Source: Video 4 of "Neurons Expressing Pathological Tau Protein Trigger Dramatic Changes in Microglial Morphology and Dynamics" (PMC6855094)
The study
The authors use live confocal imaging of transgenic zebrafish to examine how microglia, the resident macrophages of the brain, behave around neurons expressing a disease-causing mutant human Tau protein (hTau P301L).

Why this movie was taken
It is part of the work on microglia and dying neurons. It shows a close-up from the optic tectum of a living, anaesthetised, agarose-mounted 7 dpf Tg(ApoE-eGFP; HuC-hTauP301L:DsRed) fish. Microglia carry eGFP (green). The fish was incubated in acridine orange, which labels apoptotic cells and is shown in white. Acridine orange is much brighter than GFP but spectrally close to it, so it also appears in the green channel. The hTau neurons carry DsRed, but no red is evident in the sample frames. Single panel; no printed clock or scale bar seen. The caption gives 30 s between frames and 39 min in total, but the file has 59 frames (about 29 min at that interval), so the exact duration is uncertain.

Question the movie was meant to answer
How do the microglial cell and the acridine orange-labelled material around it behave over time, in shape, position and contact?

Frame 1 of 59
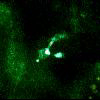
The optic tectum of this 7 dpf fish contains neurons built to express mutant human Tau, and microglia that patrol among them. Microglia are the brain's resident macrophages: in healthy zebrafish brain they extend and retract actin-driven processes, detect nucleotides and exposed phosphatidylserine from dying neurons, engulf the corpses into phagosomes and digest them in acidic lysosomes. ApoE-eGFP marks the microglia, while acridine orange marks apoptotic material; the dye can also collect in acidic compartments, so a labelled body inside a microglia may be a corpse already being digested. The movie tests whether this cell reaches, contacts and takes up such material.

At the start, the microglia is polarised, with a weakly eGFP-positive body and one long, curved process arching away from it. A strongly acridine orange-labelled mass sits where the process leaves the body, and a smaller labelled patch lies along the process, so the cell has probably already taken up some debris, although a single view cannot separate internal from attached material. Another labelled body lies a short gap away under the arch, probably an uncleared apoptotic neuron or fragment, and a small one lies at the opposite edge of the cell body. Because the dye bleeds into the eGFP channel, eGFP around these bodies does not prove microglial wrapping. DsRed-Tau is not evident, so the dying cells' Tau status is unknown.

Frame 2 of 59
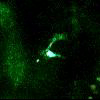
The microglia probably draws the detached acridine orange-labelled body toward its soma within about 30 s. The gap has closed: one large wedge of labelled material now abuts the cell body, tapering into a thin tail that reaches the body's former position. The cell's total label falls by only about 15%, so the two bodies have more likely joined than one has vanished. The arched process barely moves, so drift of the whole cell is unlikely.

In other zebrafish work, microglia capture dying neurons at branch tips, and the phagosome then travels along the branch to the soma [PMC9674339]. A second, faint branch may have done that here, with the tail as its remnant. Earlier I read this body as probably uncleared; it may already have been held by the cell. Alternatively, the soma's own load pushed outward to meet it, or a focus shift joined them in view; the haze of the surrounding tissue changes too, so that remains open. Dye bleed-through hides the membrane, so engulfment is not proven.

The small labelled body opposite stays put, while weakening eGFP at the near side of the soma leaves it more isolated, perhaps because cytoplasm is shifting toward the cargo.

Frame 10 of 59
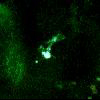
The microglia finishes pulling in its cargo within about 90 s, then starts probing for more. The tapered labelled wedge rounds into a compact sphere against the soma, with a smaller labelled lobe beside it, while the tail thins, separates and fades to a faint thread. This fits a branch delivering a corpse and retracting. The rounding suggests a tension-bound phagosome, and its persistence next to the soma strengthens the case for uptake over a focus shift, though bleed-through still hides the membrane.

Short, thin processes then sprout from the loaded soma, probably by local actin polymerisation. One reaches the small labelled body about 3 min after the previous note, is still linked to it 30 s later, and has thinned to a trace by the end; the body stays outside, almost where it was. The touch looks exploratory. In other zebrafish work, thin actin filopodia are not phagocytic, and about 40% of phagocytic cups abort [PMC9674339], so a touch without capture is not surprising; the process could also have passed at another depth.

The arched process persists, its labelled patches shifting along it, probably as transported vesicles.

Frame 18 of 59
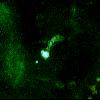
The microglia renews its link to the small acridine orange-labelled body and again fails to collect it. A thin process is back within about 30 s, holds for about 3 min and is gone by the end. The eGFP beside the body briefly thickens, as if the process widened there, but the body keeps its size and place. The lapse was so short that the earlier contact may never have fully broken, and holding on makes purely random probing less likely; the body probably emits a local cue or keeps weak adhesion. Capture may fail because no phagocytic cup closes, because the body is anchored, or because the cell is busy: in other zebrafish work, microglia engulf one apoptotic neuron at a time [PMC9674339].

Meanwhile, a slender, straight eGFP strand appears beside the neck of the arch within about 1 min and stays, dimmer at the end but still traceable. It may be a side branch, or a radial glia-like fibre entering focus, since similar thin strands cross the wild-type ApoE-eGFP tectum in the same study. Most short processes around the loaded soma withdraw, consistent with rapid actin turnover. The cargo's smaller lobe packs against the sphere, perhaps as phagosomes cluster or begin fusing. The labelled patch in the arch weakens, leaving small, ring-like eGFP outlines that could be vesicles; transport, digestion or a focus change could explain the loss.

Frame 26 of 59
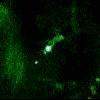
The microglia now draws its main cargo away from the small acridine orange-labelled body and toward the arched process, and the cargo shrinks. The cell first extends a short, hooked protrusion from the cargo end, perhaps a membrane ruffle or an open phagocytic cup, but this is gone within about a minute, apparently without catching anything. The cargo then makes a quick step and creeps onward over about 2 min, shortening the neck of the arch. The small body barely moves, so tissue drift cannot explain the widening gap. Actomyosin contraction or dynein-driven phagosome transport could do this, and movement with the cell strengthens the case for uptake.

The cargo's labelled area falls by about 40% and its acridine orange signal by about 30%, while the small body keeps its brightness, so bleaching is unlikely. Digestion fits, but dye changes in an acidifying phagosome, or part of the load turning out of focus, could look similar. The side lobe is no longer distinct, perhaps through fusion or rotation, while a small tail trails behind. A hollow, eGFP-rimmed ring appears in the neck, possibly a vacuole or looped membrane, and the straight strand beside the neck fades to a trace.

I earlier called the cargo end the soma, but the broad eGFP-rich end of the arch could equally be the cell body.

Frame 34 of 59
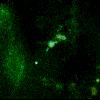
The microglia keeps hauling its main cargo toward the broad eGFP-rich end, which itself barely advances. After a brief pause, most of the movement comes within about 2 min, then the cargo slows and takes a small late step. The neck shortens and its hollow ring disappears, perhaps through collapse or merging. This convergence favours the broad end as the cell body and the cargo as a phagosome moving inward, though the nucleus is unseen.

The cargo loses a further 40% or so of its acridine orange signal while the small body stays bright, so general bleaching is unlikely. Label in the broad end rises at the same time. In other zebrafish work, microglial lysosomes stay mostly in the soma and meet phagosomes arriving there [PMC9674339], so the broad end may be gathering acidic compartments; digestion, dye redistribution or a local focus change could all contribute.

Behind the cargo, the tail draws out toward the small body, thins to a thread without visibly reaching it, then shortens; it is probably a retracting branch still adhering to tissue. The straight strand beside the neck reappears in its old place although the cargo has moved alongside it, so it is either a branch held by tissue or a fixed glial fibre. The broad end briefly forms rounded lobes, then a mesh of ring-like outlines suggesting vacuoles, while fine processes come and go on its far side.

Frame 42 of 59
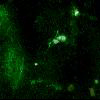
The microglia brings its main cargo up against the broad eGFP-rich end, closing most of the remaining neck within about 2.5 min and holding it there. The broad end hardly advances, so the cargo does most of the travelling, as expected for a phagosome arriving at the cell body. A thin eGFP strand now runs past the cargo's outer side, suggesting that cytoplasm surrounds it; this strengthens the case for internalisation, despite dye bleed-through.

The cargo keeps shrinking and loses about another third of its acridine orange signal, while the broad end's mesh of rings gives way to rounded lobes whose label rises by a similar amount. Dye or digested material may be passing into acidic compartments in the lobes, although loss from one and gain in the other could also reflect a change of depth. The trailing branch persists, thin and beaded, and a slender new process grows from the far side, so the loaded cell still probes. The straight strand beside the neck fades away. The small labelled body remains uncollected.

Beyond the broad end, a second bright body with a ragged eGFP edge emerges almost in place over about 2 min. The tissue has begun to drift slowly, so it is probably another loaded microglia rising into focus, though a newly labelled dying cell is possible.

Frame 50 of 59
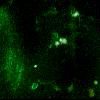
The microglia stops hauling and holds its load as a tight cluster while its edges keep remodelling. The cargo stays against the two rounded lobes as three close but distinct bodies, so the phagosomes have probably docked without fusing. Most of the cluster's small displacement is shared with the uncollected labelled body, which suggests tissue drift rather than migration.

The trailing branch stays long, with a curved tip, for about 2 min, then becomes shorter and blunter. The far-side process shortens, and by the end a faint, broad eGFP sheet spreads from that flank, perhaps a lamella or cytoplasm entering focus. The lobes look as strongly labelled as the cargo, so what I called the cell body may be mostly packed phagosomes.

The second bright cell sends out thin, changing processes, which favours a loaded microglia over a dying neuron. Elsewhere, below the uncollected body, an eGFP-rimmed hollow ring sharpens over about 3 min, possibly a microglial phagocytic cup or vacuole, though a focus change could also reveal it.

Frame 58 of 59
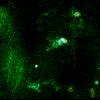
The microglia packs its labelled cargo more tightly and shifts its cytoplasm to the trailing side, facing the uncollected body. Over about 3.5 min the three bodies close into one compact mass; the former cargo dims and loses its separate outline while the neighbouring lobes brighten. The cell's total acridine orange signal stays nearly steady, so the label is being concentrated rather than lost, which favours fusion or overlap in depth over digestion in this interval. In other zebrafish work, microglial phagosomes fuse with a single large compartment, the gastrosome [PMC13250125]; whether that happens here cannot be seen.

Meanwhile, the far-side sheet narrows into a branch, curls and disappears, as an eGFP-rich mesh builds at the trailing end. A hollow ring there, without a strong acridine orange core, is gone 30 s later: probably a brief macropinosome or an empty phagocytic cup. A thin process then points toward the small labelled body without reaching it.

The second loaded cell extends a branching, looped process for about 3 min, supporting its identity as a microglia. The lower ring I called a possible cup or vacuole becomes a changing, branched structure with no obvious corpse, so it is more likely part of another probing microglia.

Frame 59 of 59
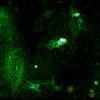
In the last 30 s, the microglia replaces the thin process that pointed toward the small acridine orange-labelled body with a broader, rounded, eGFP-outlined extension on the same flank. Its mesh now includes open, ring-like compartments, probably macropinosomes or vacuoles near a ruffling edge, although looped processes would look similar. No strong acridine orange core lies inside them, so this is not evidence of new uptake. The labelled mass stays packed at the opposite end. The dimmer material on its trailing side, next to the mesh, is where the former cargo was last distinct, but its outline is gone, so its fate can no longer be followed.

The second loaded cell holds its place, and its outline changes no more than in the preceding minutes. The small labelled body remains uncollected, shifting only slightly, as does another labelled body far from the cell, so drift is likely. Over the movie, this microglia probably gathers and concentrates one load while repeatedly failing to collect another nearby target. Its total label ends at about half the starting level while the small body stays bright, which fits partial digestion.

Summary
Microglia find dying neurons with actin-driven processes, engulf them and carry the phagosomes inward for digestion, as known from other zebrafish work [PMC9674339]. Here (at 30 s per frame), an eGFP-positive microglia probably brings a detached acridine orange-labelled body to its loaded end by 0.5 min, and the load rounds into a compact sphere by about 2 min. Thin processes then come and go, and the cell links to or passes near a small labelled body at 3.5–4 min and again from 5 to 8 min, without collecting it. From about 10 to 20 min the cell hauls the main cargo, in steps and pauses, toward its broad eGFP-rich end, probably the cell body. The broad end advances little, so the cell shortens from arched to compact. The cargo shrinks as it travels: between 4.5 and 24.5 min it loses about 80% of its acridine orange signal, while the small body stays bright and label in the broad end roughly doubles. By 24.5 min the load is a cluster of three bodies, and by 28–29 min a single packed mass with an eGFP mesh on its trailing side. A second loaded cell, probably another microglia, appears between 17 and 19 min.

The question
The movie answers this partly. Shape and position are clear: the microglia changes from arched and polarised (frame 1) to compact (frames 50 and 59), while its main load moves with it and away from the small body, which only drifts (frames 10, 34, 59). The load's loss of label is also clear, and bleaching does not explain it; digestion is the likeliest cause, and in another movie of the same study a microglia digests two engulfed Tau neurons in about 20 min. Dye changes in acidic compartments or a change of depth could add to it. Contact is less certain. The gap to the detached body closes in frames 1–2, and the later shared movement supports uptake, but the surroundings also change in that first step and no phagocytic cup is seen closing. Acridine orange bleed-through hides the membrane, and the depth is unknown, so neither engulfment nor the link to the small body is proven. With DsRed not evident, the movie cannot say whether the dead cells expressed Tau.

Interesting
The small labelled body stays uncollected despite about 4 min of near-continuous apparent contact. In other zebrafish work, microglia engulf one neuron at a time, limited by their single centrosome, and thin actin filopodia are not phagocytic [PMC9674339]; a cell occupied with its first load, touching only with thin processes, would fit. Low phosphatidylserine or anchoring are alternatives. The persistence is clear, the cause a guess. A centrosome marker with an annexin V or secreted A5 reporter, in z-stacks across loaded and unloaded cells, would test this.

The cargo moves inward in steps and pauses, which could reflect dynein transport or actomyosin contraction. I am fairly sure of the stepping and unsure of the motor. Tracking phagosomes with microtubule and actin markers, and inhibiting dynein or myosin II, would separate them.

Label rises in the broad end as the cargo dims. It could be passing into lysosomes or a shared compartment such as the gastrosome [PMC13250125], or the focus could be shifting. A lysosomal marker and a pH-insensitive corpse label, imaged in fast volumes, would tell; a membrane reporter would also show whether the late hollow eGFP-rimmed rings are macropinosomes, empty cups or looped processes.

